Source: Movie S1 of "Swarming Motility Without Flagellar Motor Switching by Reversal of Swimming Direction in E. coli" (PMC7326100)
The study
The authors grow E. coli swarms on soft Eiken agar containing the surfactant Tween 20 and study how individual cells move in the crowd. They compare wild type with a ΔcheY mutant (strain HCB1736), whose flagellar motors do not switch rotation direction.

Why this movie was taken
It is one of several examples of single ΔcheY swarmer cells tracked on a swarm plate. A small fraction of cells carrying an mCherry plasmid (about 1:50 for monolayer tracking) is mixed with unlabelled cells of the same strain, so the surrounding swarm is dark. The bright grey object is the mCherry-filled cell body; flagella are not labelled. The clip is probably from the monolayer region, but this is not stated. Single panel, epifluorescence, 40× dry objective, 30 °C, 25 frames per second (0.04 s per frame), printed clock 0.00 to 1.20 s. Scale bar 3 µm.

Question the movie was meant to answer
How do the position, direction of travel and body-axis orientation of a single ΔcheY cell in a swarm change over about a second?

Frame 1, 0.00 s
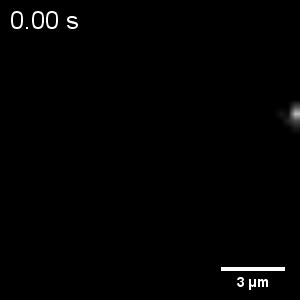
A swarm of E. coli is a crowded layer of rod-shaped cells moving in a thin film of fluid on soft agar, where Tween 20 helps by lowering surface tension. Each rod carries several flagella, driven by rotary motors that run on the proton motive force. When the motors turn counterclockwise, the helical filaments bundle and push the cell along its long axis. In wild type, phosphorylated CheY binds the motor and promotes clockwise rotation, which loosens the bundle and lets the cell tumble or, in swarms, back up through it. Without CheY these motors should stay counterclockwise, so a cell in open liquid would swim smoothly. Any sharp turn or mismatch between travel and body axis here would therefore probably be mechanical: collisions and steric alignment with neighbours, the flows they stir up, or a bundle disturbed by neighbours or by the surfaces of the thin film. The mutant shows what cells can still do when motor switching is removed.

At the start, only part of one mCherry-filled cell, probably a pole, lies within the field, cut off by its border. The dark space is presumably packed with unlabelled siblings rather than empty. Body length, axis and heading cannot yet be read, and one frame cannot show whether the cell is entering or leaving.

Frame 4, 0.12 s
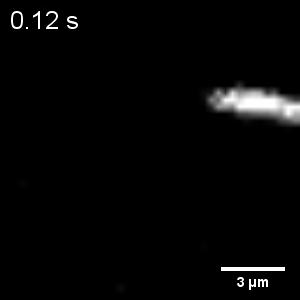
The cell is entering the field pole first and driving forward along its own long axis, as expected if its counterclockwise motors hold a flagellar bundle behind the body. The leading pole advances about 3.8 µm in 0.12 s, roughly 30 µm/s, without an obvious stall. Its path tilts about 10° from horizontal and the exposed body lies at nearly the same angle, so travel and body axis agree so far. Part of this speed may come from neighbours moving the same way or from flow they generate, since dark siblings cannot be followed and advection cannot be separated from self-propulsion.

At least 4 µm of body is now visible and the rear pole is still outside, which fits the elongated cells typical of swarms, though two labelled cells end to end are not excluded. This settles the earlier uncertainty about heading. The crowd has not yet visibly deflected the cell strongly; side-by-side packing may even help keep it aligned.

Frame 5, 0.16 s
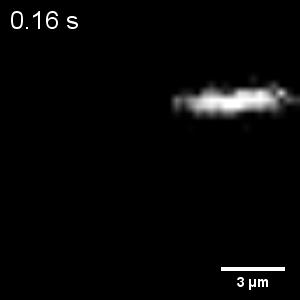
The cell keeps driving forward pole first while its body axis turns, the first sign that something is reorienting it. The leading pole gains about 1.6 µm in 0.04 s, roughly 40 µm/s, not clearly faster than before given the coarse pixels. The axis swings about 10 to 15°, from tilted one way to nearly level or slightly past it, with the rear shifting sideways more than the front. Because ΔcheY motors should not switch, a tumble is an unlikely cause; a neighbour pushing the rear or its unlabelled bundle, or local shear from surrounding cells, probably turned it. The cell does not slow visibly, which suggests a glancing interaction rather than a head-on block.

Nearly the whole body is now in view, about 5 µm long, though motion during exposure may stretch it. A single elongated cell now seems likelier than two end to end, but faint signal behind the rear leaves that pole uncertain.

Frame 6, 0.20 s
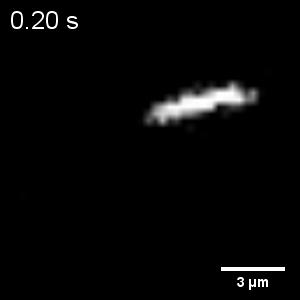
The cell keeps turning the same way without losing speed, so neighbours seem to be steering it while its bundle probably goes on pushing. Its centre advances about 1.5 µm in 0.04 s, near 38 µm/s and close to the last interval, while its axis swings roughly another 10°. Now the leading half shifts sideways and the rear pole largely follows the old path, the reverse of the previous step. The centre still travels closer to the earlier axis, so orientation has turned slightly ahead of travel, by several degrees at most given the coarse pixels.

Two successive turns in the same sense fit sustained torque better than thermal wobble, which should be only a few degrees per frame for a rod this long. That torque could come from a neighbour sliding past or from a local vortex; the dark siblings hide which.

Both poles are now visible about 5 µm apart, and no signal trails behind, which supports one elongated cell.

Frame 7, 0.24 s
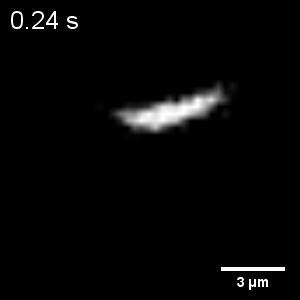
The cell keeps swimming at its earlier pace, but its turn has largely paused, so the torque from its surroundings seems to have weakened or become balanced. Its centre advances about 1.5 µm in 0.04 s, again near 38 µm/s, along a path that matches the body axis of the previous frame within a few degrees. Travel has therefore caught up with orientation, as expected when a steadily pushing bundle drives a rod along its new heading. Cells moving alongside could also help carry it.

The cell now looks slightly bowed: its rear part is tilted about 20°, while its leading end lies nearly level or tips back toward the original side. Crowd forces are unlikely to bend a stiff E. coli wall this much in 0.04 s. A slightly curved body rolling against its bundle's rotation, or reorientation blurred during exposure, is more plausible. The leading end could also be starting to turn back, but one noisy outline cannot establish that.

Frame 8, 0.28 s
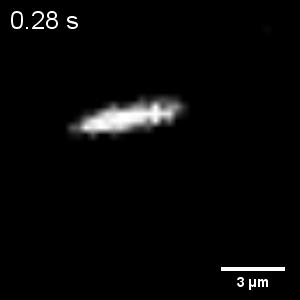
The cell is pushing straight ahead and has probably sped up, with its bundle and perhaps a co-moving stream both carrying it forward. Its centre advances about 2 µm in 0.04 s, near 50 µm/s, compared with about 38 µm/s before; the difference exceeds the coarse pixel size, but a single interval may not last. Isolated E. coli usually swim more slowly, near 20 to 30 µm/s, so neighbours moving the same way probably add advection, or a crowded stretch has just opened up. The dark siblings hide which.

The body axis holds at about 12 to 15° and travel lies within several degrees of it, so the earlier turning torque has stayed weak. The body now looks nearly straight, and the leading end continues on the new heading, which weakens the idea that it was turning back. The vanished bow fits a slightly curved cell rolling, or simply blur and noise, rather than lasting bending.

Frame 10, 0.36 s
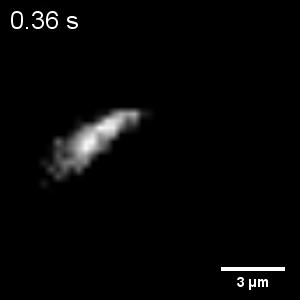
The cell brakes and is then turned sharply, so its surroundings have again begun steering it. In the first 0.04 s it advances only about 0.8 to 0.9 µm, near 20 µm/s, with its axis still near 15°. The 50 µm/s burst was therefore brief. In the next 0.04 s it regains about 30 µm/s and its axis swings some 20°, to roughly 35°, in the same sense as the earlier turn.

The leading half sweeps sideways while the rear pole largely continues forward. The centre travels at roughly 45°, steeper than either body axis, so some of this motion is probably sideways slip rather than bundle thrust. A slowdown followed by deflection at the front fits an oblique collision with an unseen sibling, although a crossing stream could also carry the cell sideways. A tumble remains unlikely without CheY.

The leading end is fainter and broader, probably smeared as it swings during exposure, though it may also have tilted out of focus.

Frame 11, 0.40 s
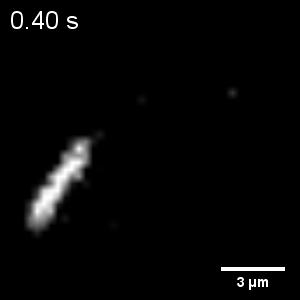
The cell is swept round and accelerates while turning, so the crowd now seems to be carrying it as well as redirecting it. Its centre moves about 2.5 to 2.8 µm in 0.04 s, near 60 to 70 µm/s, the fastest step so far, and its axis swings another 20° in the same sense, to the mid to high 50s. The leading pole heads steeply onto the new course while the rear pole still moves close to the old axis. Travel, at about 50°, lies between the old and new axes, so the sideways slip of the last step has largely gone.

A lone obstacle would tend to slow the cell, so gaining speed while turning weakens the collision idea as the sole cause. A fast, curving stream of siblings adding to bundle thrust is more likely, perhaps after an initial bump. The leading end is sharp and bright again, so its earlier faintness was transient blur or a brief tilt.

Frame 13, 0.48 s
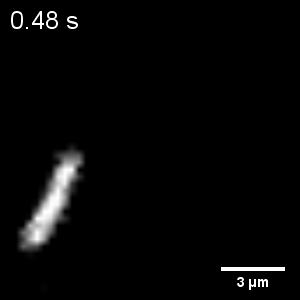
The cell brakes hard and its turn runs out, so whatever swept it round has let go and it is now driven only weakly. Its centre advances only about 0.9 µm in 0.08 s, near 11 µm/s, compared with more than 60 µm/s in the step before; both frames of this interval are slow. The axis shifts by only another 6 to 8°, mostly in the first frame, and settles in the low to mid 60s. Travel runs along it within the uncertainty.

At this scale viscosity dominates and a cell does not coast, so speed tracks the forces of the moment. Losing a helping stream should leave the bundle's own swimming speed, typically 20 to 30 µm/s. Falling below that suggests either added resistance, such as siblings packed ahead or an opposing flow, or weakened thrust from a bundle that has snagged or come partly apart. Without labelled flagella these cannot be separated. The same pole still leads, with no reversal.

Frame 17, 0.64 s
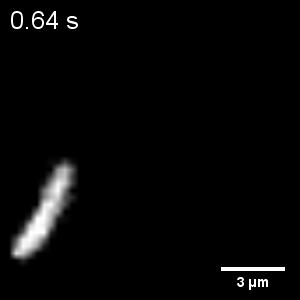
The cell has almost stalled, and still has not reversed or turned away. Its centre creeps only about 0.6 µm toward its leading pole over 0.16 s, a mean near 4 µm/s, in steps too small to separate from pixel noise. Its axis stays in the low to mid 60s, a change of a few degrees at most.

CheY-less motors should keep turning counterclockwise, but that does not guarantee thrust. Either the bundle is still pushing and siblings packed ahead balance it, or the filaments have come apart and no longer push together. Companion recordings of this mutant with dyed flagella show cells slowing while the bundle splays, so the second reading is a real rival; drag against the agar is also possible. The steady axis could mean that neighbours hold its flanks, or just that little torque acts.

Wild-type swarmers can back out of such jams by switching motor direction. This mutant should lack that route, so its escape would need the crowd to rearrange or its filaments to be regrouped mechanically.

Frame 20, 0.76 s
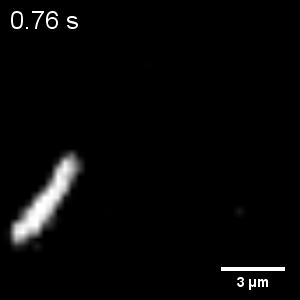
The cell has begun to slip slowly backward, toward the pole that has trailed since it entered. Its centre moves about 0.5 µm that way in 0.12 s, averaging near 4 to 5 µm/s. Both poles shift rearward without exchanging places, so travel has reversed while the body has not turned round. The motion runs some 25 to 30° off the body axis, and the former leading end slides sideways, rotating the axis back by perhaps 5 to 10°, opposite to the earlier turn.

ΔcheY motors should not switch, so backing up does not require a change in rotation direction. Siblings pressing on the front, or an opposing flow, could push the cell back, and the sideways slip suggests some outside force. Alternatively, the bundle may have come loose and begun to regroup toward the other pole; while its filaments still pull in different directions, that would also give slow, uneven motion. Unlabelled flagella leave this open, and so small a retreat could still be a brief recoil.

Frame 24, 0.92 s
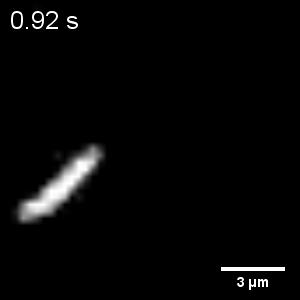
The cell keeps backing up and then pivots, so the retreat is more than a brief recoil. Its centre moves about 1 µm farther toward the old trailing pole in 0.16 s, unevenly but averaging near 6 µm/s. The same pole still faces the original heading.

For the first two frames the axis shows no lasting turn. In the last 0.08 s it swings by 15 to 20°, ending near 40°, opposite to the earlier turn. The poles swing sideways in opposite directions, so the body pivots near its middle while drifting backward. That fits shear from siblings sliding past, or neighbours pressing near both ends, better than a push on one pole. Filaments pulling on both halves of the body as a bundle regroups could also turn it this way.

Retreating this slowly still fits the crowd pushing the cell against its bundle's thrust. A bundle moving to the other pole has become more plausible as the backing continues, because thrust would stay weak until most filaments have joined it. The stall is ending, whether the crowd is rearranging or the flagella are, without any need for motor switching.

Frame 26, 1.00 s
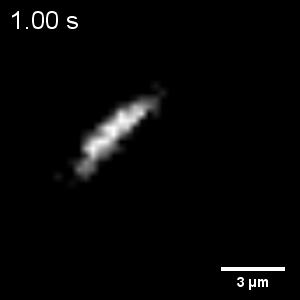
The cell breaks out of its stall backward: it accelerates along its own axis toward the pole that trailed when it entered, without turning round. Its centre moves about 0.8 µm in the first 0.04 s, near 20 µm/s, then about 2.7 µm in the next, near 65 to 70 µm/s, matching the fastest step of its earlier sweep. The axis holds in the low 40s, and the last step runs within several degrees of it, so the pivot has stopped.

The slow retreat has thus become a true reversal of travel. A bundle re-formed behind the other pole, its motors still counterclockwise, is now a strong candidate: companion recordings of this mutant with dyed flagella show the bundle splay and gather again on the opposite side. But 65 to 70 µm/s exceeds normal swimming speed, so a fast stream of neighbours probably carries the cell too, and could even do so against its thrust. Unlabelled flagella leave this unsettled; either way, no motor switching is required. The patchy, fainter body is probably motion blur or brief defocus.

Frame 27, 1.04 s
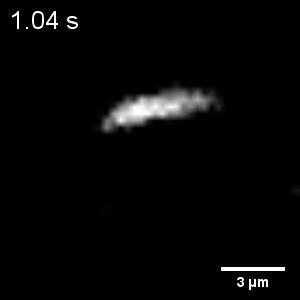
The cell keeps racing backward and is now turned as it goes, probably by a fast, curving stream of siblings adding to any thrust from its own bundle. Its centre moves about 2.3 µm in 0.04 s, near 57 µm/s, so the breakout was more than a single-frame jump. The pole that trailed on entry still leads. Two successive steps well above normal swimming speed strengthen the case for advection, though a bundle moved to the other pole could still contribute.

The axis swings some 30°, from the low 40s to about 12°, undoing most of the earlier turn and restoring its tilt before the sweep. The new leading pole runs almost level while the opposite end swings sideways. Travel, at about 30°, lies between the old and new axes, so some sideways slip accompanies the turn. The body looks bowed, with its rear end steeper, but rotation during exposure could produce that.

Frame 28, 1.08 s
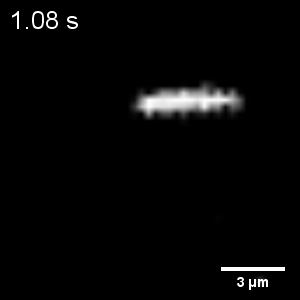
The cell keeps swimming toward its old trailing pole, but it slows as it straightens onto a new heading, so the stream that carried it out of the jam is probably weakening. Its centre moves about 1.5 µm in 0.04 s, near 37 µm/s, down from about 57 and 70 µm/s. That is close to its pace on entry, as expected if the bundle has moved to the opposite pole and pushes with some help from neighbours. Advection alone could give the same speed, so the match does not settle it.

The axis swings another 10° or so in the same sense, to nearly level, undoing the rest of the earlier sweep. The trailing end does most of the sideways swinging while the leading pole runs almost straight. Travel, at about 10°, again falls between the old and new axes, but slip is now slight. The bow has vanished within one frame, which favours rotation blur or rolling over real bending.

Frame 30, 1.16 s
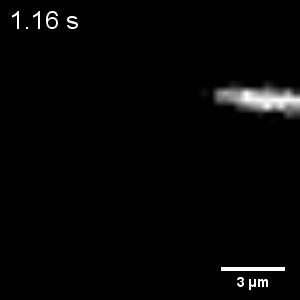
The cell keeps going old trailing pole first and now leaves the field by the side it came in, slowing and then being swept along again. Its centre advances about 0.9 µm in the first 0.04 s, near 23 µm/s and within ordinary swimming speed. In the next 0.04 s its rear pole jumps about 3 µm, roughly 75 µm/s. Only that pole can be tracked, and its end is faint, so the figure is rough.

A bundle alone is unlikely to triple its thrust so quickly, so a new pulse of neighbour flow probably carries the cell. This revises the last note: the slowing was a lull, not the end of the stream.

The axis drifts some 10° more in the same sense, slightly past level and close to its tilt on entry. The cell has thus retraced its course without turning its body round. A bundle moved to the other pole would help explain that, but remains unproven without labelled flagella.

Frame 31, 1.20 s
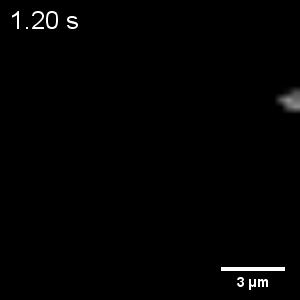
The cell is almost out of the field, still travelling old trailing pole first, and probably still carried by the fast stream of siblings. The one pole left in view, which led on entry, moves about 3 µm in 0.04 s, near 75 µm/s. That repeats the previous step, so the new surge was not just an artefact of a faint end. A speed well above normal swimming, held for two frames, again favours advection added to, or even outweighing, bundle thrust. This pole travels within a few degrees of the last readable body axis, so slip is slight. Too little body remains to read a new axis; its faint, broad end probably reflects motion blur or defocus.

Over 1.2 s this ΔcheY cell was steered, stalled and sent back without its body turning round. Its motors should not switch, so the reversal probably had a mechanical trigger. The crowd may have supplied it, but a companion recording shows this mutant also reversing in a thin water layer with no labelled neighbour close by, so a crowd may not be needed. Whether this cell's bundle changed poles remains unknown.

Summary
A swarm packs motile rods into a thin fluid film, where each cell's flagellar bundle pushes it while neighbours collide with it, align it and stir the fluid. ΔcheY motors should keep turning counterclockwise, so a tumble is an unlikely cause of turns here.

One mCherry-filled cell, about 5 µm long, entered pole first at 30–40 µm/s (0.00–0.24 s), with travel close to its body axis. It briefly reached about 50 µm/s by 0.28 s, slowed, then was swept round by roughly 45° between 0.32 and 0.40 s, reaching 60–70 µm/s. It braked by 0.48 s and nearly stalled until 0.64 s, either jammed against siblings or short of thrust.

It then crept backward, pivoted (0.84–0.92 s) and broke out at 65–70 µm/s by 1.00 s, its old trailing pole now leading. The earlier turn was undone by 1.08 s, and by 1.20 s the cell was leaving where it had entered. The trigger was probably mechanical, but neighbours and flagella were invisible, so this movie does not show whether the crowd, the thin film or a rearranged bundle caused the reversal.

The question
The movie answers this clearly for this cell, but only partly for cause. Position went in and back out: the cell crossed most of the field by 0.48 s, stalled, and was leaving about 0.6 µm from its entry point at 1.20 s. Direction of travel turned by roughly 60° up to 0.40 s, then reversed by nearly 180° through a slow phase (0.64–0.96 s). Body axis swung from near level to the low to mid 60s of degrees (0.48 s), then to the low 40s (1.00 s) and near level (1.08 s), without turning end for end. Travel and axis mostly agreed while the cell moved fast, apart from brief sideways slip at 0.36 and 1.04 s; the first slow retreat (0.64–0.76 s) ran some 25–30° off the axis. One cell cannot show how common this is.

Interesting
First, the cell reversed without turning its body, after a stall or slow creep of about half a second. In companion recordings of this mutant with dyed flagella, bundles splay and gather again on the other side as cells reverse, and one swimming cell in a thin water layer stalls and leaves by its other pole with no labelled neighbour close by. A bundle moved to the other pole is therefore the leading explanation here too, perhaps set off by contact with neighbours or surfaces, though flow may also have carried the cell. The reversal is certain, the mechanism in this cell is not. Flagella and body imaged together in a monolayer, with neighbours visible, would decide.

Second, bursts of 60–75 µm/s exceed typical swimming speeds (about 21–25 µm/s for E. coli in liquid, PMC6426603), suggesting advection by neighbours. I am fairly confident, though blur and few pixels limit each step. Imaging all cells for velocity fields, or adding passive tracers or paralysed ΔmotA cells, would separate flow from thrust.

Third, the return retraced the inward route to within about 0.5 µm and undid the turn. Neighbours may leave a lasting lane, or a local stream may have reversed. This is speculative and could be chance. Imaging the unlabelled neighbours by phase contrast, and comparing path overlap across many reversals with randomised tracks, would test it.

